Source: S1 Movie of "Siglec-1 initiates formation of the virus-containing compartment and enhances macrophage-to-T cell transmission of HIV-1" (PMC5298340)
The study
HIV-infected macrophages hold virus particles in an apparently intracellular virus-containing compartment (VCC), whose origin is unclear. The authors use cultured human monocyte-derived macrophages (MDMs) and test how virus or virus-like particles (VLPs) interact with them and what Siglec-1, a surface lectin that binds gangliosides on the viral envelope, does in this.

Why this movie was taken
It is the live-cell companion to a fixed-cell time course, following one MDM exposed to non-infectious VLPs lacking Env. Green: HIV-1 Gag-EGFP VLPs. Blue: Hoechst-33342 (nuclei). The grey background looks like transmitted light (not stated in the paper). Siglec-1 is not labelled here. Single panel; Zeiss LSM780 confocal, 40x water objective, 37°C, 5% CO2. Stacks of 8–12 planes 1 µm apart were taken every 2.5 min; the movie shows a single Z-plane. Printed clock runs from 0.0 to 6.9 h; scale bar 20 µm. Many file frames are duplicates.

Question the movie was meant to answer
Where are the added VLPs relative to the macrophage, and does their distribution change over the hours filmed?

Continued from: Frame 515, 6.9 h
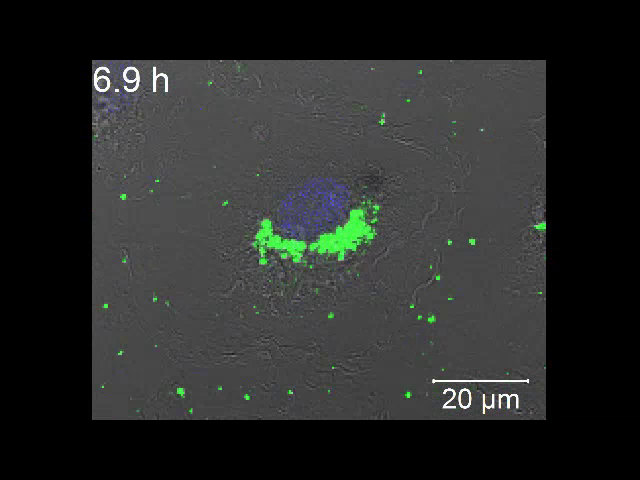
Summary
This macrophage turns scattered, Env-less VLPs into a large store beside its nucleus. It makes no Gag, so the accumulated Gag-EGFP came from outside. Siglec-1 binding gangliosides is a plausible capture step, but it is not labelled or tested here.

At 0.0 h the cell holds almost no VLPs. Spots gather over its granular cytoplasm from about 0.4 h, and separate foci surround much of the nucleus by 1.3 h. One small spot is followed inward from the thin cytoplasm between 1.3 and 1.8 h. By 2.2–2.5 h the foci become dense stores. From 2.5 to 3.2 h two clumps move inward step by step and join perinuclear Gag-EGFP, with later deliveries near 4.8 and 6.5 h. Their slow, directed motion suggests transport with actin-driven membrane flow or in surface-derived tubules, although macropinosomes could also fit. Stores meet, separate and merge: the two arms first link at about 5.0 h, are continuous from about 5.8 to 6.2 h as a crescent about 25 µm across, and at 6.9 h again have a narrow gap. In this plane Gag-EGFP area grows fastest up to about 3 h and more slowly later, though saturation may hide further packing. Linked membrane pockets and clustered endosomes both remain possible.

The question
The movie answers this partly. The change in distribution is clear for this cell: VLPs lie mostly beyond or near its margin at 0.0 h, in separate perinuclear stores at 2.2–4.8 h, and in a crescent along one side of the nucleus at 5.7–6.9 h. The thin periphery never carries more spots per area than the surroundings, so VLPs concentrate centrally without piling up at the edge.

Whether they are truly inside the cell is not answered. One plane without a membrane marker cannot separate closed compartments from surface-connected pockets or deep surface folds. Env is evidently not required for gathering, but the need for Siglec-1 is untested. A neighbour's smaller cluster hints at generality, and the study's second movie supports it: two more macrophages also gather Gag-EGFP beside the nucleus, mostly after about 4.5 h and in smaller amounts.

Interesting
1. Followed particles mostly move inward at 0.3–0.8 µm per minute. This may report retrograde actin flow carrying bound VLPs, but it is slower than the 1–5 µm per minute seen along protrusions of other cells (PMC2518865); in other macrophages VLPs move inward in surface-derived tubules (PMC11925468). I am fairly sure of the motion, less of the mechanism. Image labelled actin, membrane and CD98 tubules alongside VLPs, and compare inhibition of Arp2/3 or myosin II with nocodazole.

2. Stores repeatedly join, part and change partners. They could be one deformable network rather than separate vesicles; uninfected macrophages do contain plasma-membrane-connected networks (PMC3751737). Confidence is low, because links may leave the plane. Fast volumetric imaging, photobleaching one lobe, and adding a membrane-impermeant dye or EGFP quencher late would test continuity and access to the medium; electron microscopy could show connecting necks.

3. Stores first lie on several sides of the nucleus, then occupy one half beside the granular cytoplasm. The cell may have a preferred collection zone, perhaps near the microtubule-organising centre, or the nucleus may shift away from it. The asymmetry is clear in this plane; its cause is a guess. Labelling the centrosome and Golgi and disrupting dynein would help.

